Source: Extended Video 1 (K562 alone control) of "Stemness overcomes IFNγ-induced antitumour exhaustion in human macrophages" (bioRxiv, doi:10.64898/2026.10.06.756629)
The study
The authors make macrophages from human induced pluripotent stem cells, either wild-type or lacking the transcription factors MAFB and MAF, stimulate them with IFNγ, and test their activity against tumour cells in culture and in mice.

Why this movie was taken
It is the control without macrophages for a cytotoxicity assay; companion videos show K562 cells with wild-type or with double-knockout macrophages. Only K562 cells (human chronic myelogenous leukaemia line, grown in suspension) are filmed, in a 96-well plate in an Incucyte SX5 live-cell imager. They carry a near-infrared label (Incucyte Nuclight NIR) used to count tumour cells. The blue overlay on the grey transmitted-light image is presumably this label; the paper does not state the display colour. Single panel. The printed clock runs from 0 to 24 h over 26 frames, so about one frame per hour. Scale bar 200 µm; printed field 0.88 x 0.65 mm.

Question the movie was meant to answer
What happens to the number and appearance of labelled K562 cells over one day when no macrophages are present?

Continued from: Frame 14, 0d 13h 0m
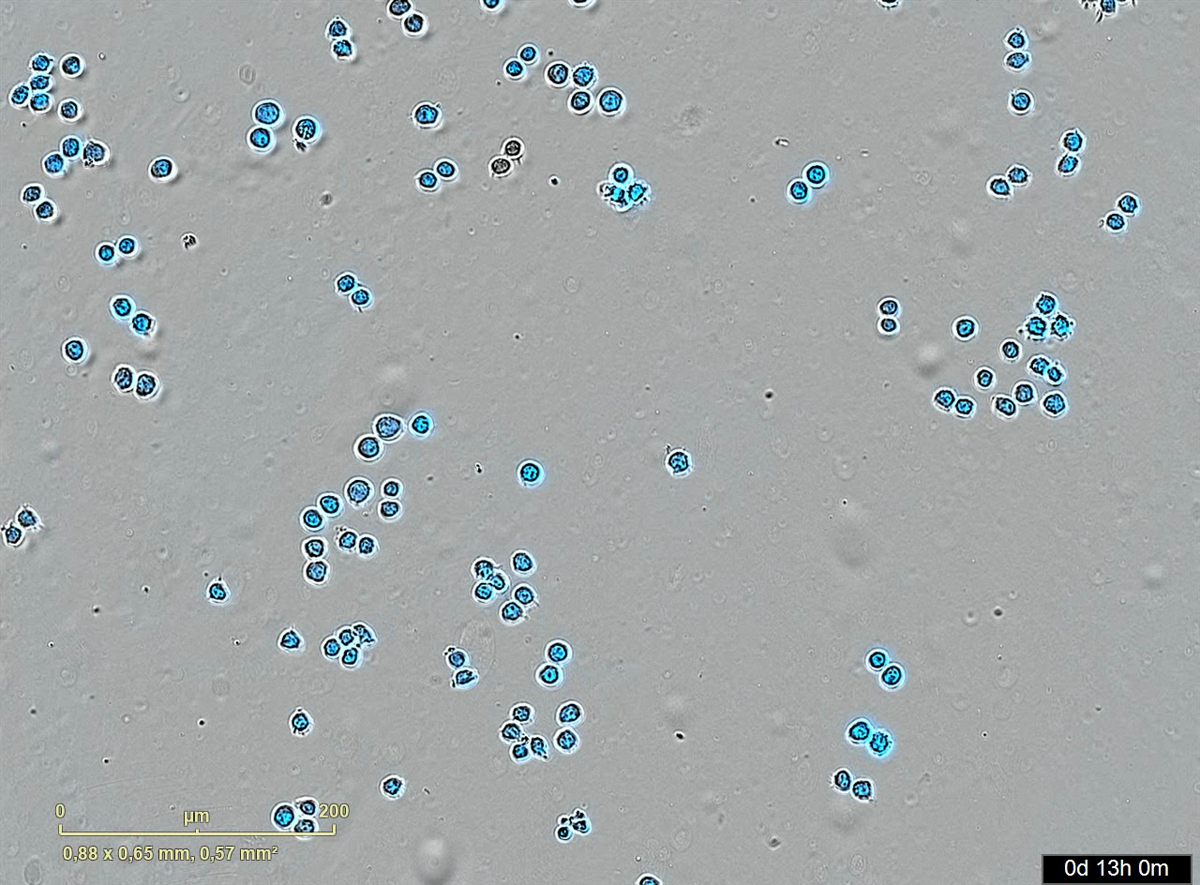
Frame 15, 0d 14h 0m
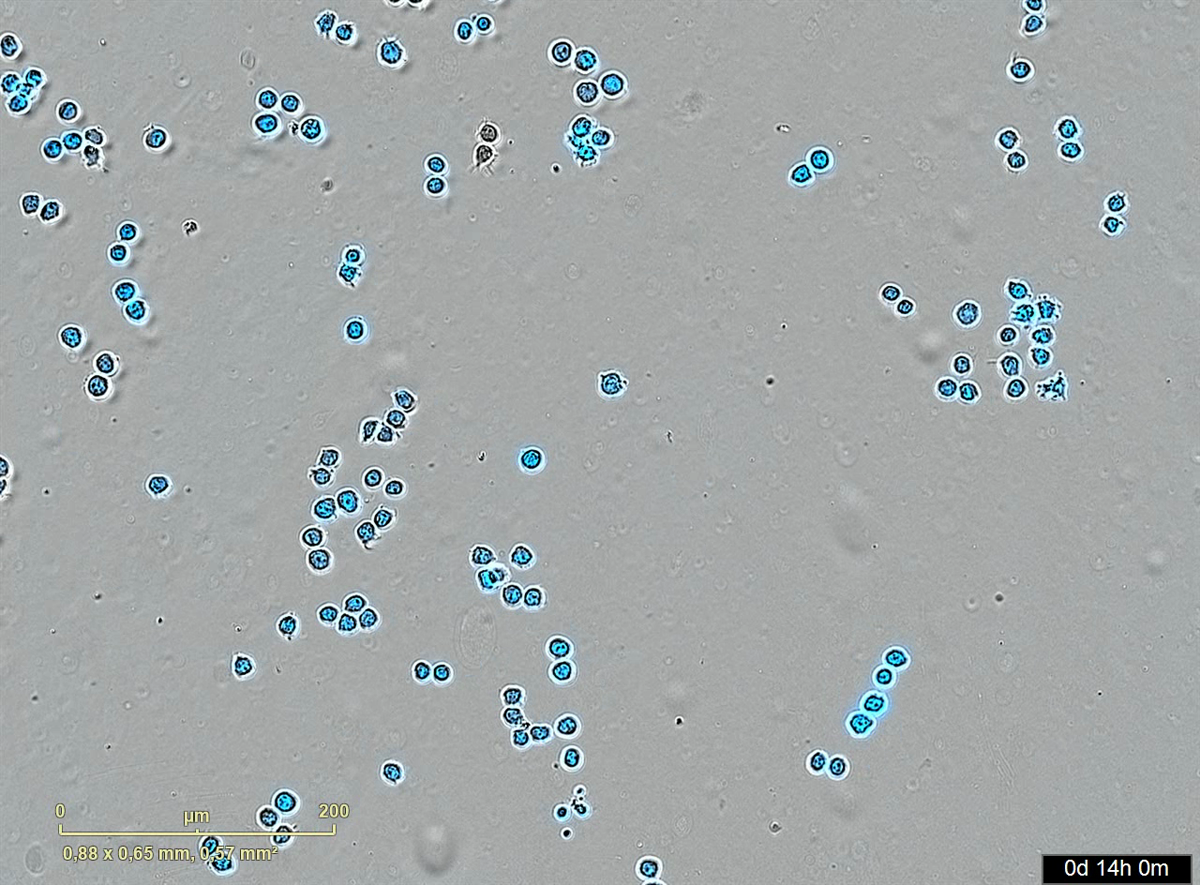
The K562 cells go through another cluster of divisions, with intact cells now in the mid-120s. In the left-centre group, two enlarged neighbours give way to four smaller, irregular cells, and the large, pale cell below them to a ragged pair. At upper left, a trio becomes four as its large member divides. Drift leaves exact parentage inferred. Before dividing, the pale cells held label that was weaker and spread through a larger area. This suggests the nuclear envelope had probably broken down and released the reporter into the cytoplasm, while their daughters hold it more compactly.

Two ragged cells near the lower middle are probably now a smooth pair, again favouring reversible roughness. In the right-hand cluster, a large round cell has become strongly blebbed yet stays labelled, so it may be dividing or starting to die. The unlabelled daughters grow surface processes but remain intact. The fragments near the bottom spread farther apart, consistent with continued breakup of a dead cell without phagocytes.

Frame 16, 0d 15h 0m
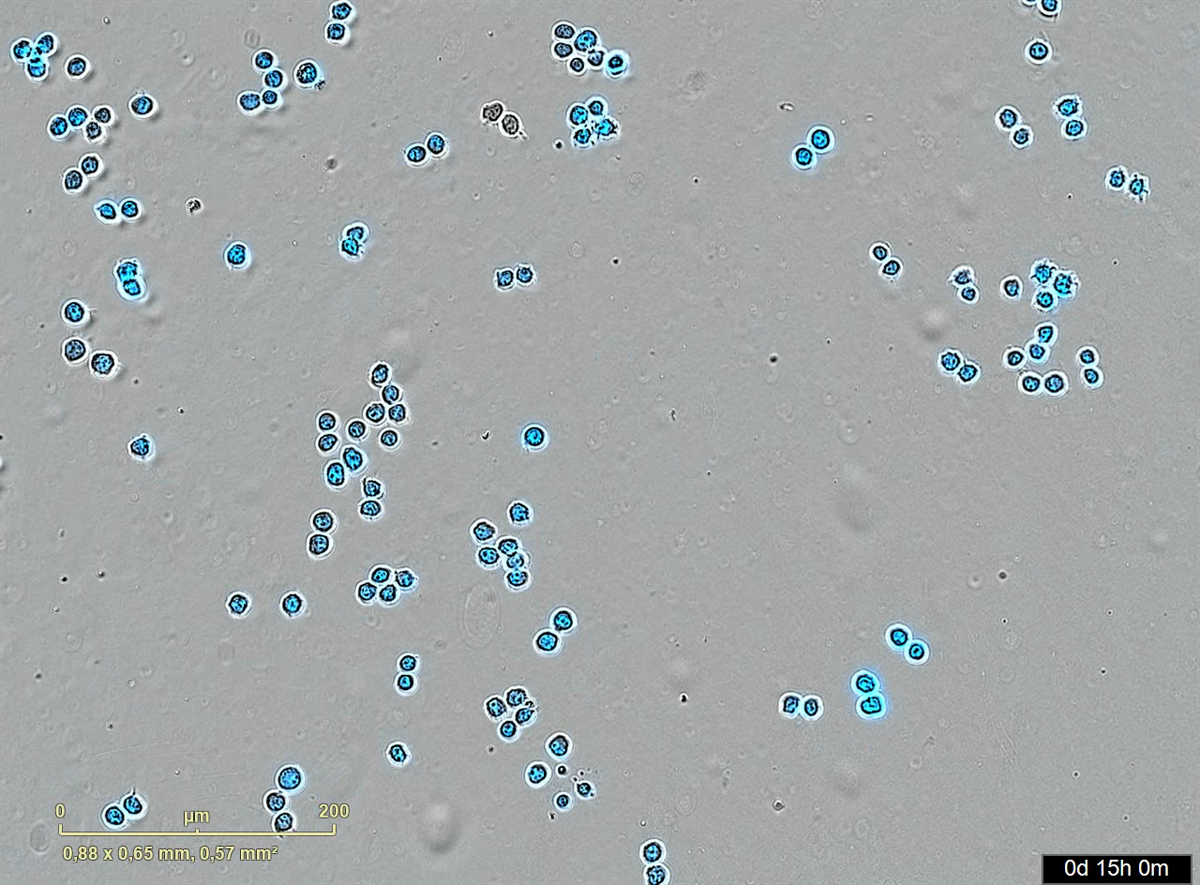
The K562 cells divide at about six places across the field in this hour, more than the three or four expected from a one-day doubling but within ordinary scatter, so it need not mean that their cycles are in step. In the upper-middle group, four cells become six as two give way to smaller pairs, and at upper left one large cell is replaced by two. The strongly blebbed cell in the right-hand cluster is best matched by a compact pair of smooth, labelled cells. This favours division over the death I left open. A round cell beside that cluster probably divides too, and the lone ragged cell near the middle is likely the pair now about 100 µm away, a shift matched by another loose cell.

The spiky daughters at left-centre have become round and smooth, supporting a temporary, probably actomyosin-driven, roughness around mitotic exit. Their two large neighbours have elongated and may divide next. The unlabelled daughters remain intact.

The count stays in the mid-120s, probably because cells drifting out at the edges offset these births. The old fragments persist, and no new death is evident.

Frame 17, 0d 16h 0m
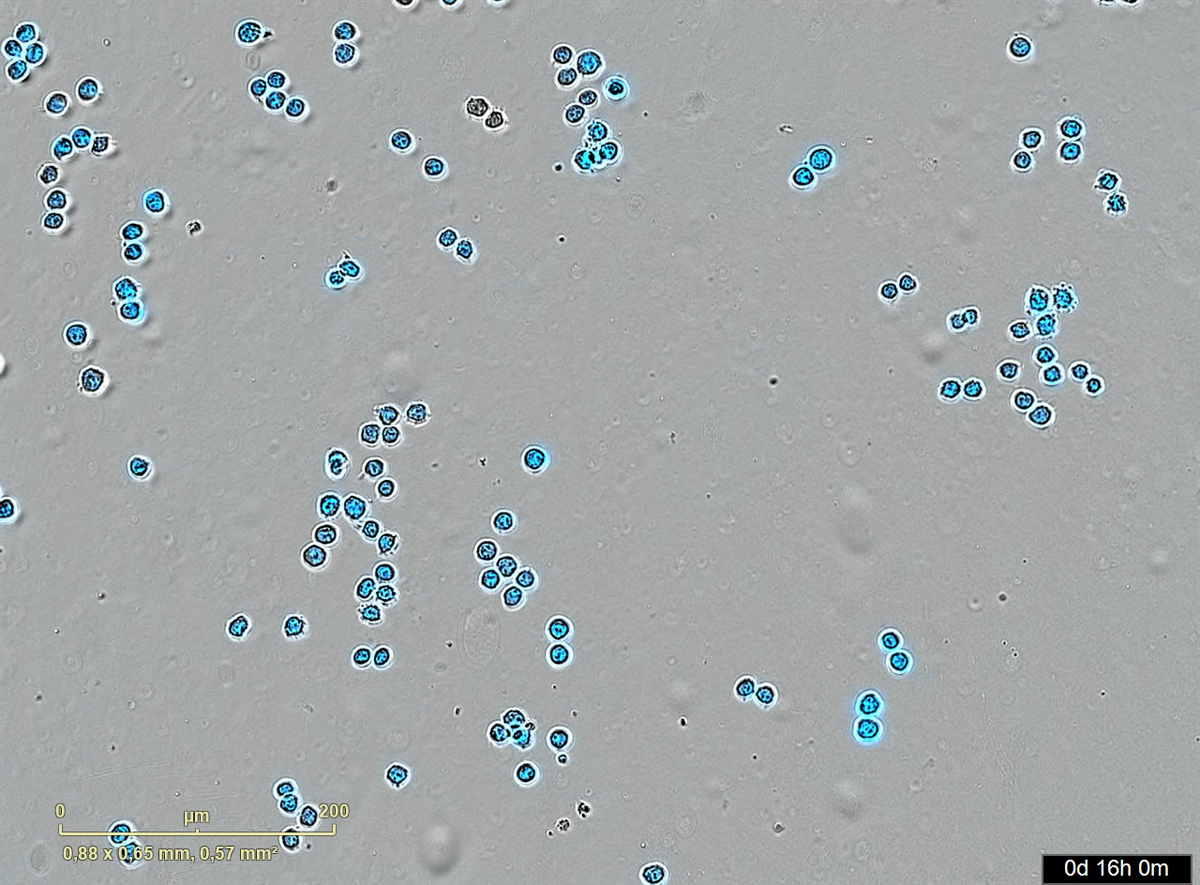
K562 proliferation slows for this hour. The one convincing division is in the lower-left group, where the large cell at the top gives way to two smaller labelled cells, turning three into four. Intact cells remain in the mid-120s, with gains and losses at the field edges. The two elongated neighbours at left-centre, which I thought might divide next, are still two large cells.

Several labelled cells in the left-centre groups become ragged without an obvious division, so surface roughness is not specific to mitotic exit and probably also reflects ordinary cortical activity. The unlabelled daughters stay intact.

Death advances in the old fragments near the bottom. Two small, stationary bodies that still held label at 15 h are now granular and almost unlabelled. Their membranes have probably become leaky, letting the reporter escape or degrade, as in secondary necrosis when no phagocyte removes apoptotic remains. Another small labelled body lies against an intact cell. No new wave of death is visible.

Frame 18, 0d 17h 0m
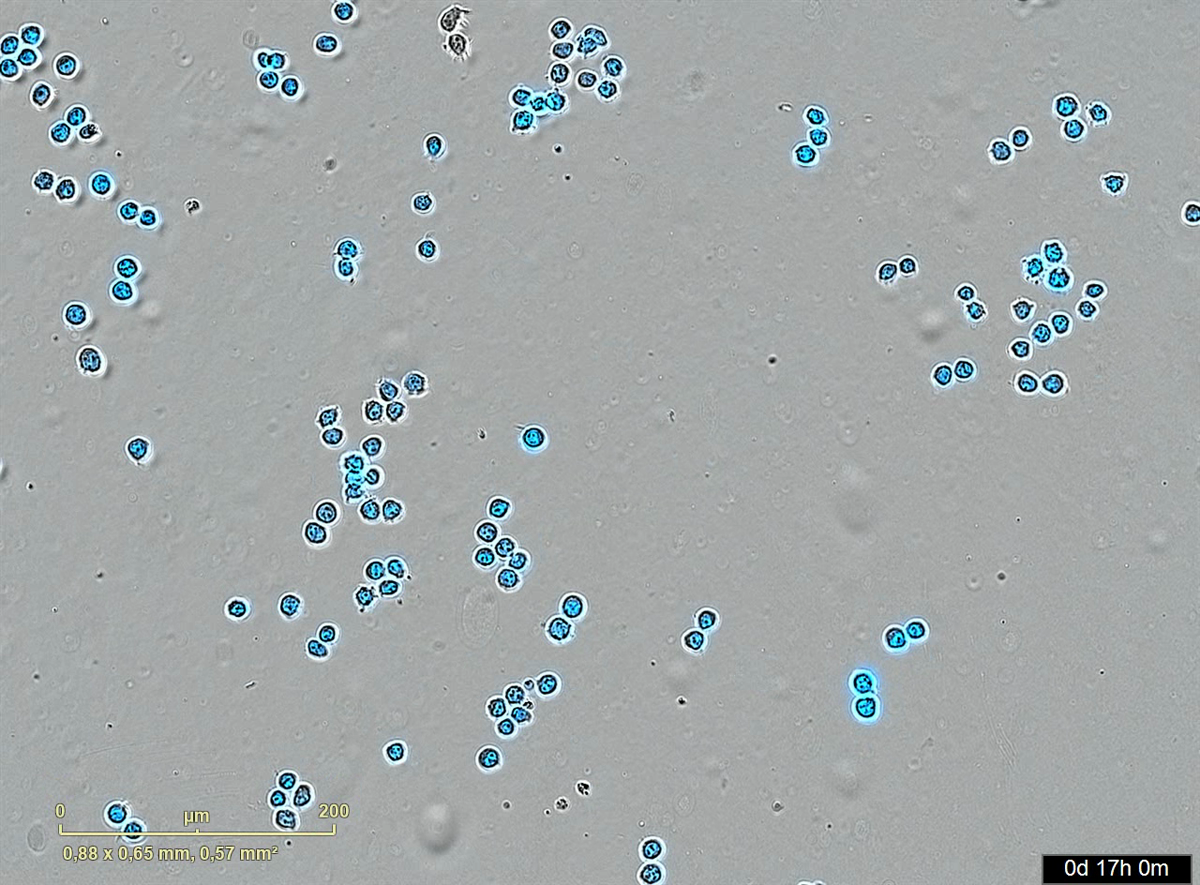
K562 division picks up again after the quieter hour. The clearest case is the isolated pair in the upper right-centre: its large, strongly labelled member gives way to two small, touching cells beside an intact partner. In the upper-middle group, a round, bright cell is replaced by another bright pair. At left-centre, the two enlarged, bright neighbours become three smaller, ragged bright cells, taking their small cluster from six cells to seven, so one has probably divided an hour later than I expected. Just above them, a pair that lay overlapped an hour ago and looked like one irregular cell has separated, which is movement rather than a birth.

Not every large, bright cell divides: the strongly labelled lower-right pair and the lone cell near the middle remain unchanged, so size and brightness alone do not predict imminent mitosis.

The count stays in the low to mid-120s; the view has shifted by about 15 µm, adding to exchange at the edges. The unlabelled daughters bear longer processes but remain intact. The lower-middle labelled body and the old granular remains persist beside viable cells, uncleared, and no new death is evident.

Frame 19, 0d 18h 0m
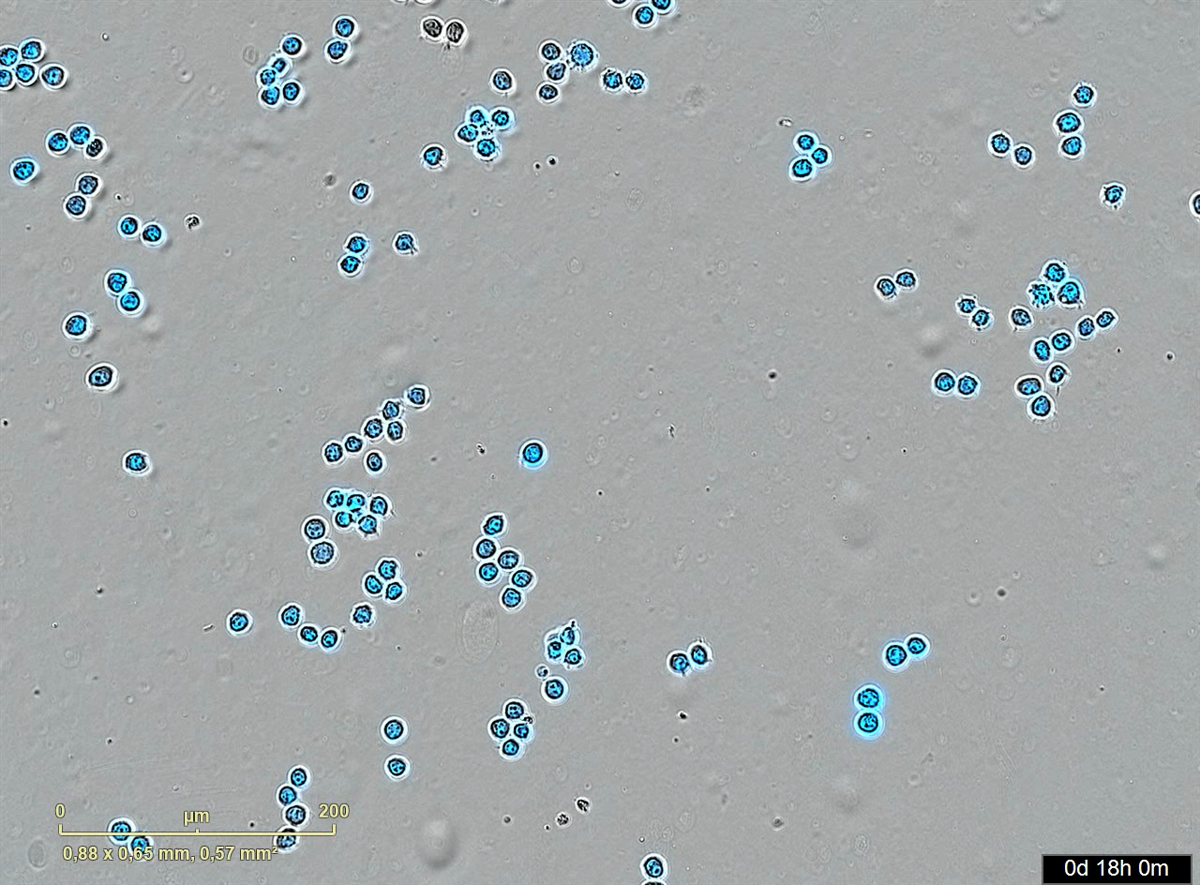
K562 division slows again but does not stop. The best case is the large pair below the central six-cell cluster, where two smooth cells give way to at least three smaller, ragged labelled cells, one tipped with blebs. At least one has probably just divided, with the cortical contraction suggested earlier.

Elsewhere most groups keep their number. Intact cells stay in the low to mid-120s, with the field again shifted by about 10 µm and new cells entering at the top edge. Two recent births hold up: the new bright pair in the upper-middle group is still a touching pair, now ragged and a little apart from the others, and the left-centre cluster around the bright neighbours still has seven cells, one partly hidden beneath the rest. A large, spiky cell in the upper-middle group remains undivided.

The unlabelled daughters become rounder and lose most of their long processes, as several labelled left-centre cells also do, supporting reversible membrane activity in living cells. Small granular material now lies among four upper-middle cells, perhaps shed blebs or debris, while all four remain intact. The old remains persist uncleared, with no clear new death.

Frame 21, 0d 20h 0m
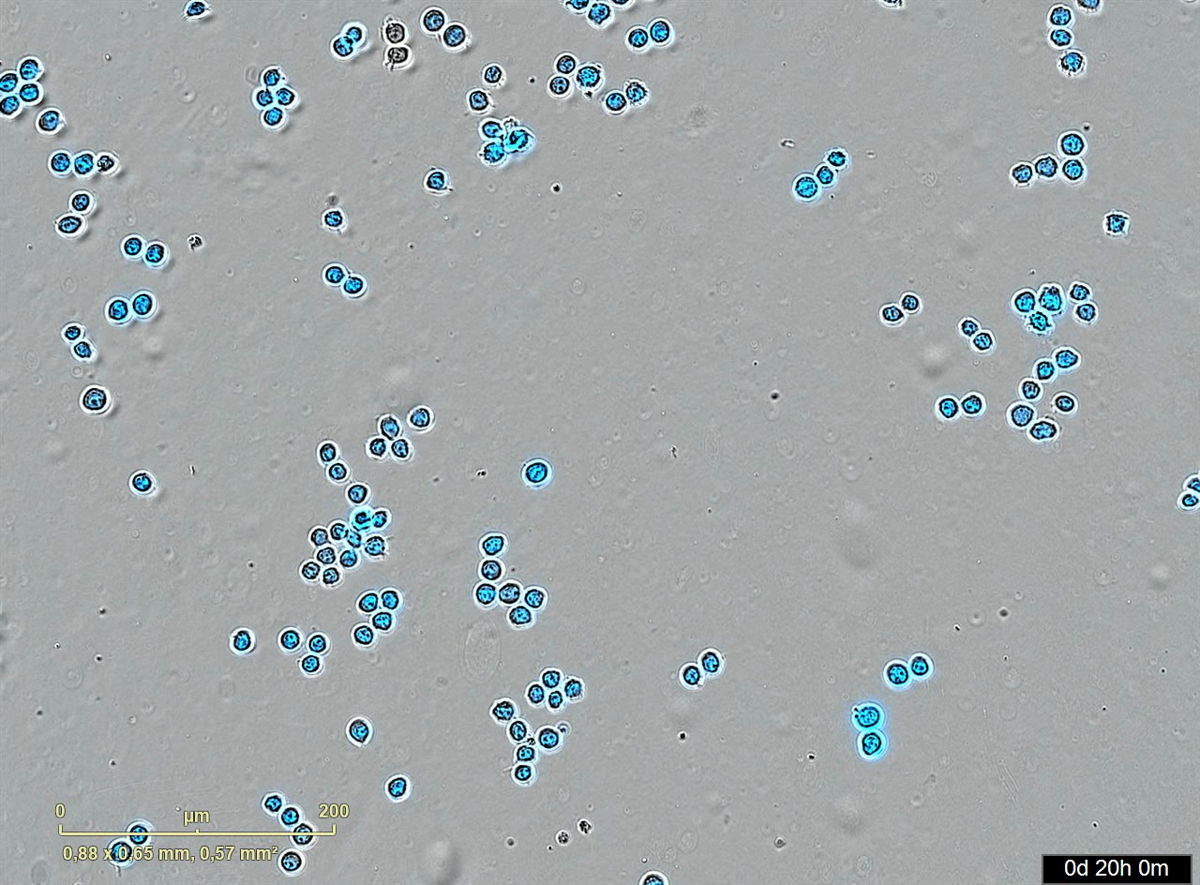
The K562 cells are dividing actively again, and a pale, enlarged pair at the outer side of the left-centre cluster supplies the clearest sequence. One has become two small labelled cells by 19 h, while the other turns ragged with pale, spread-out label; by 20 h it too is replaced by two, leaving four. The brighter seven-cell cluster beside them keeps its number. A lone cell near the left edge follows the same course: it is pale and enlarged at 19 h, then two small cells at 20 h. This supports reporter dispersal on nuclear-envelope breakdown and its return to daughter nuclei.

In the lower middle, the three ragged cells resolve within an hour into four smooth ones, so both members of the original pair have probably divided.

Intact cells rise to the mid-130s, partly through entry at the top edge; overlapping cells make the count approximate. The unlabelled daughters remain intact, the lone central cell stays undivided, old remains persist, and no new death is clear.

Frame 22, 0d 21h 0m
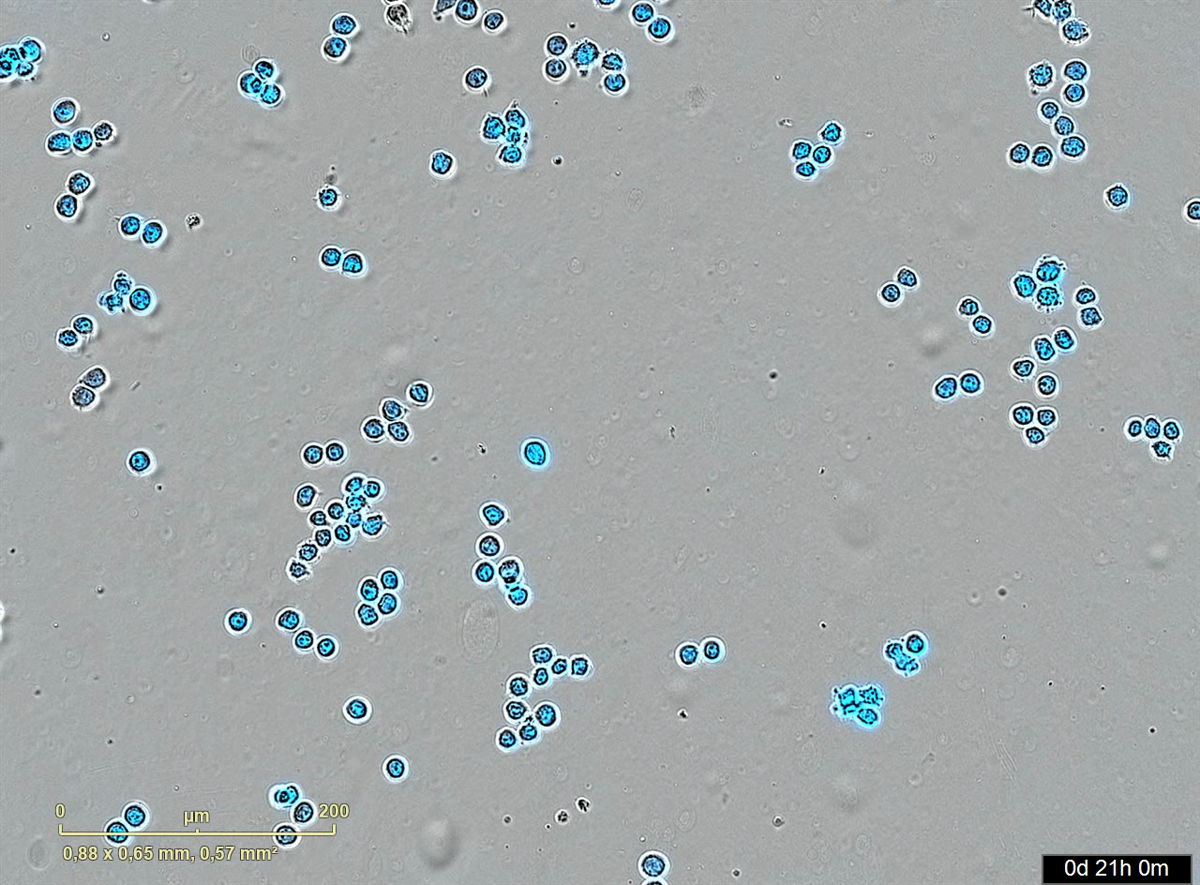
The K562 cells go through another strong burst of division, and one cell is caught separating. In the lower-right group, the larger member of the smooth pair is now a blebbed dumbbell with label in both lobes, the shape expected as an actomyosin ring pinches a cell in two. Just below, the bright pair that had stayed undivided becomes three or four strongly blebbed, labelled bodies. At least one cell has probably divided, and keeping the label argues against death.

The long-undivided central cell becomes oval, with label filling nearly its whole body, so it has probably entered mitosis with its nuclear envelope broken down. The remaining large cell of the upper right-centre trio gives way to two, making four. At left, a pale, enlarged cell becomes a pair, and one of two neighbours becomes a ragged pair.

Intact cells rise to roughly 140, partly through a group entering at the right edge. The unlabelled daughters are leaving view at the top. Old remains persist, with no clear new death.

